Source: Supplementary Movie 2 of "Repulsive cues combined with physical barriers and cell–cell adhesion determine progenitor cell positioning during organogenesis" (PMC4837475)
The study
The authors use primordial germ cells (PGCs), the progenitors of gametes, in living zebrafish embryos to ask how progenitor cells are kept at the site where an organ, here the gonad, develops. They combine live imaging, genetic perturbation and simulations.

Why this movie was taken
It is part of the basic description of PGCs after they have reached the gonad region, in a Tg(kop:egfp-f-3'nos3) embryo with no perturbation described. PGC membranes carry farnesylated EGFP (turquoise); somatic cell nuclei are labelled red-orange by injected h2b-mcherry RNA. Single panel, lateral view, anterior left, dorsal up. Two-photon three-dimensional time-lapse starting at 24 hours post fertilization, one time point every 2 min; the printed clock (hours:minutes) runs from 00:00 to 03:42 h. Overlaid circles and lines are tracks of one PGC, green in one part of the movie and yellow in a later part. Scale bar 25 µm.

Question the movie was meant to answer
What do individual PGCs within a cluster do over time once they are at the gonad region, relative to each other and to neighbouring somatic cells?

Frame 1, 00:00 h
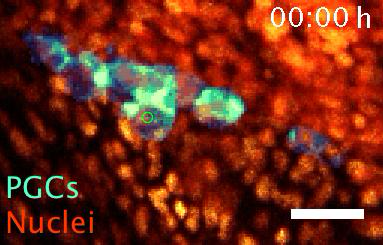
Primordial germ cells (PGCs), the founders of eggs and sperm, have reached the region where the gonad will form and sit there as a loose, elongated group among somatic cells. In zebrafish, other work shows that PGCs are specified far from this site by maternal germ plasm and migrate individually, pushing out pressure-driven blebs and following the chemokine Cxcl12a through the receptor Cxcr4b. The nos3 3'UTR confines the farnesylated EGFP to germ cells, because somatic cells clear such transcripts, so the membrane signal outlines PGCs, while H2B-mCherry shows the nuclei of the surrounding tissue.

At 24 hpf, most PGCs in view are packed together anteriorly, with the strongest membrane signal where they abut or overlap in depth. One rounded PGC lies just behind them, and another sits about 15 µm further back, apparently separate. Somatic nuclei crowd densely on the dorsal side and look more discrete ventrally, so the group lies between differently organised tissues. The tracked PGC occupies the group's ventral edge.

One frame cannot show motility. PGCs might stay because they stop moving, because they adhere to one another or to somatic cells, or because they keep moving but are guided or confined. Following this cell relative to its neighbours should help separate these possibilities.

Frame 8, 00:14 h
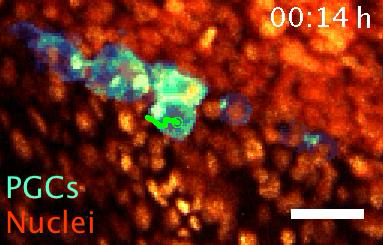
The PGCs are still motile at the gonad region, which argues against the idea that they stay because they stop moving. The tracked cell travels about 10 µm posteriorly in 14 min, advancing quickly at first, slowing and turning briefly dorsally, then moving posteriorly again. Nearby ventral somatic nuclei barely shift, so tissue drift does not explain its path. Blebbing probably drives the movement, but blebs are not resolved here.

The PGCs also exchange neighbours. A strongly labelled cell behind the group joins it within about 4 min and ends up against the dorsal side of the tracked PGC. A dimmer PGC then appears at the rear and becomes separated from that pair, so the single rounded cell I described there was probably two overlapping in depth. By 00:14, the pair has also drawn away from the more anterior PGCs. Contacts therefore look short-lived rather than locked by strong adhesion, although weak adhesion or guidance could still hold the group at this site.

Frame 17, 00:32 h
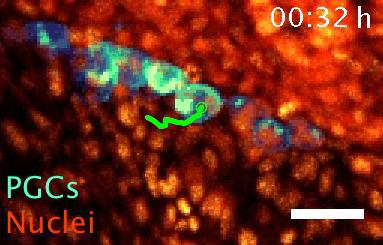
The PGCs keep moving and remake contacts they had just lost, and their paths now follow the boundary between the dense dorsal tissue and the looser ventral tissue. The tracked cell goes another 10 µm or so, slowly until 00:20, then posteriorly and dorsally. A bright compact patch stays on its anterior, trailing side. It is probably Golgi membrane, which farnesylated EGFP also marks; in zebrafish PGCs the Golgi sits at the rear [PMC8260996], so the patch reports which way the cell faces. Its dorsal partner moves the other way, back against the anterior PGCs. By 00:26–00:28 a narrow gap divides the two, yet by 00:32 they touch again, now end to end instead of stacked. Contact is therefore reversible, consistent with adhesion weak enough for cells to slide and separate.

Behind them, the dim PGC lengthens toward the rear cells, narrowing the space between them. The whole group thus becomes a nearly continuous row. The tracked cell's return from the ventral edge suggests guidance or confinement along the boundary, but attraction, repulsion and a physical barrier would all look alike here.

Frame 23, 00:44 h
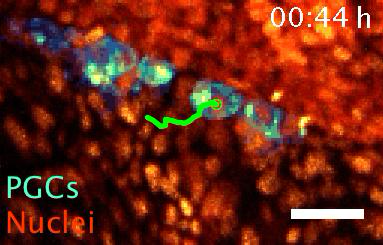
The tracked PGC swaps partners, leaving the anterior PGCs to join the posterior ones, while the whole group stays along the tissue boundary. It keeps contact with its former dorsal partner until about 00:36, as it stretches posteriorly. By 00:38 the two have parted, with no visible tether, and the tracked cell rounds up as the gap widens to about 5 µm. This quick release supports weak or readily broken adhesion. The bright, probably Golgi-rich patch remains at its trailing side, in line with persistent polarity.

Because the tracked cell advances about 5 µm while its former partner shifts only slightly anteriorly, the tracked cell's own motion accounts for most of the separation. Its stretched front reaches the nearest posterior PGC by 00:38, but a gap of 2–4 µm opens at 00:40–00:42 as the tracked cell rounds up and that PGC's slender anterior end shortens. The two are close to touching again by 00:44, so this first contact is brief. On reaching the dense dorsal tissue, the tracked cell's dorsal climb levels into posterior movement. That tissue may act as a barrier, although guidance along the boundary would also fit.

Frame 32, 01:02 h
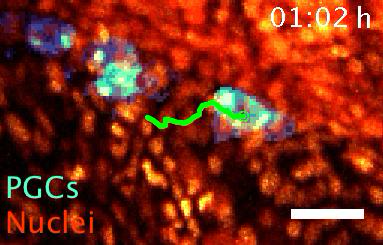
The PGCs move in opposite directions along the same tissue boundary, so the row breaks into separate groups without any cell clearly leaving it. The tracked cell advances another 10 µm or so, now posteroventrally along the edge of the dense dorsal tissue, which fits a barrier or boundary guidance. Its contact with the posterior PGC becomes continuous by about 00:52. From about 00:54 a second, dimmer PGC spreads anteriorly along its ventral flank, probably sliding past at another depth.

Its former partner briefly lengthens, then from about 00:50 moves anteriorly into the anterior group, widening the gap between the two to roughly 25 µm, though dim membrane around a nucleus lies in part of that space. The partner's bright patch also trails, supporting a polarised rear, until it merges into a broader bright area by 01:00. The most anterior PGC rounds up and separates from that group.

Such opposite movement argues against collective migration toward one shared source. Simple repulsion on contact also explains little, since both cells press into other PGCs without turning back.

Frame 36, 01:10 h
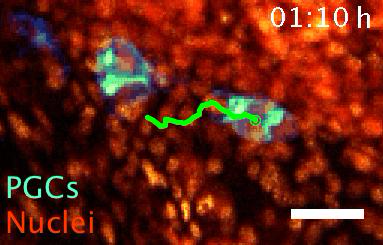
The PGCs now settle into close pairs while still moving, so they can press together without stopping. The tracked cell pauses until 01:04, then moves about 4 µm posteriorly by 01:08 and slows again, still along the dorsal tissue edge and with its bright patch at its rear. A strong membrane band lies between its front and the posterior PGC, whose nucleus remains ahead of it. At the same time, dim membrane that had spread along its ventral flank shows at its rear by 01:10. A second PGC has therefore probably slid past it in the opposite direction, at another depth.

In the anterior group, the merged bright area resolves into two PGCs stacked across a nearly straight interface by 01:10. Both carry their bright patch on the anterior side, so both probably face posteriorly. Two apposed membranes would explain the strong interface signal. A flat interface fits adhesion, but crowding could also flatten it. The most anterior PGC stretches posteroventrally and dims, probably partly leaving the imaged depth.

Ventrally, a somatic nucleus holds compact chromatin that changes from a bar to a partial ring, probably a metaphase plate turning, so nearby tissue is proliferating.

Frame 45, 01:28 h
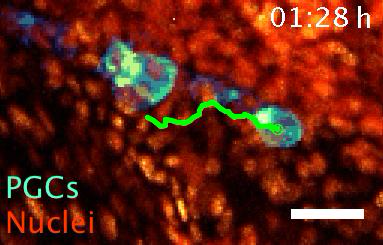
The PGCs rearrange within their groups without leaving the tissue boundary, so close packing has not locked them together. The anterior pair keeps its straight interface until about 01:16. The interface then tilts and bends as one member spreads posteriorly, with a smooth, rounded front about 8 µm beyond the pair's earlier edge by 01:28. A small rounded outline with its own bright spot emerges on the anterior side from about 01:26, so the apparent pair may hold a third, overlapping PGC. Strong signal where they meet comes partly from their bright rear patches as well as from apposed membranes. Adhesion that permits sliding would fit.

The tracked PGC advances about 5 µm by 01:16, then only creeps, rounding up with its bright patch still at the rear. The band at its front disappears, and the posterior PGC fades from view by about 01:18. The dim, slender PGC already at the tracked cell's rear draws away anteriorly. A small bright spot appears beside the tracked cell's rear at 01:22 and moves anteriorly at the slender PGC's posterior end, where a trailing Golgi would lie. The sliding PGCs have thus probably changed places with the tracked cell, although overlap in depth hides the moment of passing. The slender PGC partly bridges the gap to the anterior group.

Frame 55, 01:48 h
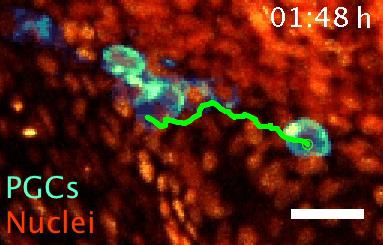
The tracked PGC breaks its last visible contact and travels alone, still along the tissue boundary, while the others gather behind it. A dim PGC end touches its rear until about 01:32. They then move apart about equally, opening a gap of nearly 20 µm, so no neighbour visibly holds the cell back. It advances roughly 12 µm, slowing late, with its bright patch still trailing. A small pointed protrusion appears at its front by 01:38; the front then extends before rounding by 01:48, consistent with blebbing, though too coarse to confirm.

In the anterior group, one member rounds up while another moves posteroventrally against the dim PGC material. A narrow, strongly labelled link still joins them, much of it the bright patch at the moving cell's trailing side, so it need not be a stretched contact. The slender dim PGC is probably two cells: each outline holds a nucleus and a bright spot at its posterior end, which fits two PGCs that both face anteriorly.

Ventrally, a compact somatic chromatin body gives way to two bodies about 10 µm apart by 01:48, probably anaphase.

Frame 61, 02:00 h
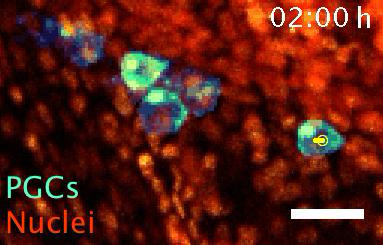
The PGCs left behind gather into a compact trio, while the tracked PGC, still alone and without contact, slows rather than escaping. Most of its roughly 5 µm posterior advance occurs by 01:56. Its bright patch still trails, and its front is pointed at 01:54, round at 01:56 and pointed again by 01:58, consistent with repeated bleb-like extension yielding little progress.

The trio forms because the anterior, strongly labelled PGC stretches posteroventrally until about 01:56, then shortens and rounds up as its rear follows. Its neck widens against its neighbour, so part of the narrow link was probably this cell's own leading end. The neighbour now resolves as one rounded, dim-bodied cell with a bright, probably Golgi-rich cap on the side facing the anterior PGC.

The dim PGC behind rounds up around a nucleus by 01:56. Far anteriorly, another dim PGC outline extends posteriorly toward the trio, consistent with gathering at a shared site, though attraction and confinement remain indistinguishable.

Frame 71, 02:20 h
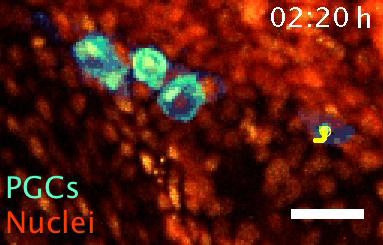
The PGCs realign into a row along the tissue boundary, so the trio was only a passing arrangement. Its ventral member moves about 8 µm posterodorsally, back toward the dense tissue, with its bright cap trailing, as a Golgi at the cell's rear would. By 02:16 a narrow gap separates it from the central PGC, closing to near contact by 02:20. The central PGC changes shape repeatedly but makes little net progress.

The dim anterior PGC sends a slender front toward the group at 02:06, then its body shifts about 5 µm posteriorly. A somatic nucleus appears between it and the central PGC, so proximity need not mean direct PGC–PGC contact. A small membrane piece at the central cell's anteroventral edge detaches visually by 02:14; whether it is a rear remnant or the newcomer's tip is unclear.

The tracked PGC shifts only about 3 µm, mainly dorsally, and fades while others stay bright or brighten, so it has probably moved toward the edge of the imaged depth. Its isolation still does not become a sustained escape posteriorly.

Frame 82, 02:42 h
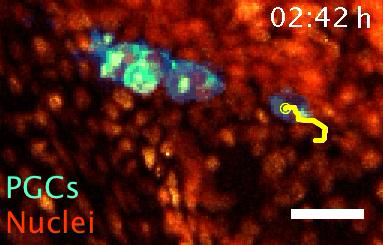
The tracked PGC turns back on its own, with no visible PGC contact to pull it. It moves about 15 µm anterodorsally along the dense tissue edge, fastest between 02:28 and 02:32, while ventral somatic nuclei barely shift. A modest bright patch now lies on its posterior, trailing side, so the cell has probably repolarised rather than been pushed. The gap to the group shrinks to about 15 µm. Its return could reflect a local cue, a somatic barrier or repellent limiting how far it can move posteriorly, or a spontaneous turn. Chemokine attraction is the weaker choice, since the guidance cue is reported to fade from the gonad region at the end of the first day, while PGCs stay motile [PMC8260996]. One reversal cannot decide.

The other PGCs keep exchanging contacts. The dim anterior PGC advances, presses against the central cell by 02:28 and then partly rides over its dorsal side, so the somatic nucleus between them did not block contact for long. The posterior member moves about 6 µm posterodorsally, opening a small gap around 02:28–02:34 that narrows to near contact as it lengthens toward the returning cell. Its bright cap stays in its trailing half but by 02:38 lies inside the cell, clear of the outline, as an organelle would.

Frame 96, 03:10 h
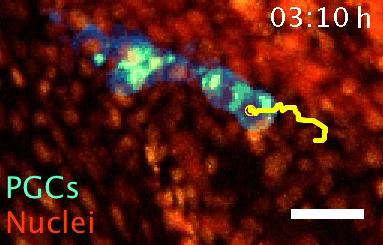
The tracked PGC rejoins the others after about 90 min without visible contact, so separation was reversible and cohesion cannot require continuous adhesion. It continues anteriorly by about 12 µm, creeping until 02:56 and then covering roughly 4 µm by 03:00. The posterior group member approaches too, rounding up by 02:56, pointing toward the tracked cell at 02:58 and moving about 10 µm posteriorly overall, with its bright cap still trailing. Both sides therefore close the gap, touching by about 03:02. By 03:10 their flanks press together with strong membrane signal at the junction. The tracked cell's bright posterior patch supports sustained repolarisation, and its brighter outline suggests it has returned into the imaged depth. Mutual attraction is possible, but reversal at the edges of a confined zone would produce the same meeting.

The neighbour meanwhile leaves the central PGC, opening a gap of about 7 µm by 02:56. Dim membrane around a nucleus later spans this space, perhaps another PGC. The central cell loses its round outline and extends a dim lobe anteroventrally, while a dim PGC becomes distinct anteriorly.

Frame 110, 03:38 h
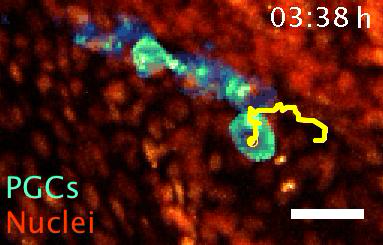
The tracked PGC turns ventrally, leaving the dense dorsal edge while still touching its neighbour. It moves about 10 µm into looser tissue, covering roughly 4 µm by 03:14 behind a pointed front beside a somatic nucleus, then rounding by 03:20 and slowing to almost no progress after 03:34. Strong signal lies on its dorsal, trailing side, so it may have repolarised again, though the neighbour's overlapping front also brightens that side. Confinement therefore cannot be a strict track along the dorsal tissue: the ventral side is penetrable, though the slowing leaves room for resistance or weaker guidance there.

The neighbour moves about 9 µm posteriorly with its bright cap trailing, and its dim front slips over the tracked cell's dorsal side into the vacated place. Contact thus stops neither cell. Behind it, the central PGC rounds up, then by 03:38 tapers posteriorly toward the dim PGCs, which again form a continuous row.

Ventrally, a compact somatic chromatin body resolves by 03:38 into two about 10 µm apart, probably a division.

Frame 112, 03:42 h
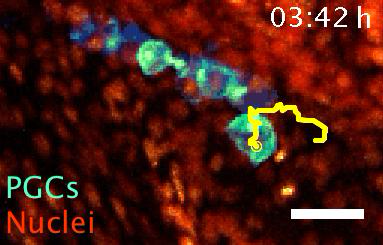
The PGCs are still moving as the recording ends, so reaching the gonad region has not switched off their motility; in other work it wanes only later, with little movement by 36 hpf [PMC12967139]. The tracked cell resumes a slow ventral-posterior advance of about 2 µm, and its rounded front becomes pointed by 03:42, consistent with renewed protrusion. Its dorsal end still appears to meet its neighbour's dim front.

The central PGC rounds up and shifts about 2 µm posteriorly, keeping its narrow leading extension. Behind its neighbour's cap, a clearer membrane outline now encloses a nucleus, supporting my suggestion that a separate PGC fills the former gap. Ventrally, the paired somatic chromatin bodies move apart to about 12 µm, strengthening the case for anaphase.

Over the movie, individual PGCs leave, reverse and rejoin while the group keeps to the same stretch of boundary, its labelled mass shifting only about one cell diameter posteriorly. Cessation of movement or permanent adhesion cannot explain this. Because the chemokine cue is reported to fade from the site by this stage [PMC8260996], somatic barriers or repellents, perhaps helped by brief adhesion, are the likelier restraints, but perturbations are needed to separate these.

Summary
Zebrafish PGCs reach the gonad region by guided single-cell migration, as known from other work. Here they remain motile while staying near the boundary between dense dorsal and looser ventral tissue. The tracked PGC starts within the group at 00:00, swaps partners by 00:44, and loses its last visible contact around 01:32. By 01:48 it lies alone, nearly 60 µm posterior to its starting point.

It then slows, reverses between about 02:20 and 02:42, and touches the others again by about 03:02. After that it turns ventrally, ending about 13 µm into the looser tissue at 03:42, still moving. The remaining PGCs pair, slide, separate and re-form rows throughout, and dim PGCs probably slip past the tracked cell in the opposite direction around 01:00–01:30. Ventral somatic nuclei shift only about 1 µm and dorsal tissue about 5 µm, so tissue drift cannot explain these paths.

The PGCs therefore behave as active individuals whose contacts are reversible. In other work, the guidance cue fades from the gonad region at the end of the first day while PGCs remain motile; the gut then acts as a midline barrier, and tissues expressing lipid phosphate phosphatases repel PGCs [PMC8260996]. Such restraints, perhaps with brief adhesion, probably hold the population here, but none was tested in this movie.

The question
The movie answers the descriptive question clearly for the tracked PGC and partly for the cluster. PGCs keep moving, exchange neighbours, leave the group and return, travelling mainly along the somatic boundary. Separation from the anterior PGCs shows by 00:44 and from all others by 01:48; 02:42 shows the solitary reversal, and 03:10 the reunion, followed by ventral movement. Permanent adhesion and arrested motility are therefore not needed for PGCs to stay.

The other cells overlap and fade with depth, so their identities and contacts are less certain, and the tracked cell's identity while dim relies on the overlay. With only nuclei labelled, somatic surfaces and any barrier remain unseen, and the side view cannot test a barrier at the midline.

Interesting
1. The tracked PGC turns back without visible PGC contact (02:20–02:42). It may meet a repellent or a posterior barrier, or simply lose polarity and choose a new front. The reversal is clear, its cause unknown. Mapping reversal positions across many cells against labelled somatic tissues and any remaining Cxcl12a would help.

2. A bright patch usually trails moving PGCs, and in the tracked cell it changes sides after the reversal. It is probably the Golgi, which farnesylated EGFP also marks and which lies at the PGC rear [PMC8260996], so it can serve as a built-in compass for each cell's direction. I am fairly confident of the pattern, less so where cells overlap, because apposed membranes also look bright. Faster imaging with a Golgi marker and an actin reporter could show whether the new front forms before the Golgi moves.

3. The tracked PGC enters ventral tissue but not the dense dorsal tissue (03:10–03:42). If the dorsal tissue includes somites, this would fit the reported role of somite Wunen-family proteins in dorsoventral positioning [PMC12967139], but its identity is not marked here. Confidence is low, from one excursion. Somatic membrane labelling, loss of the phosphatases and counting crossings on each side would test this.

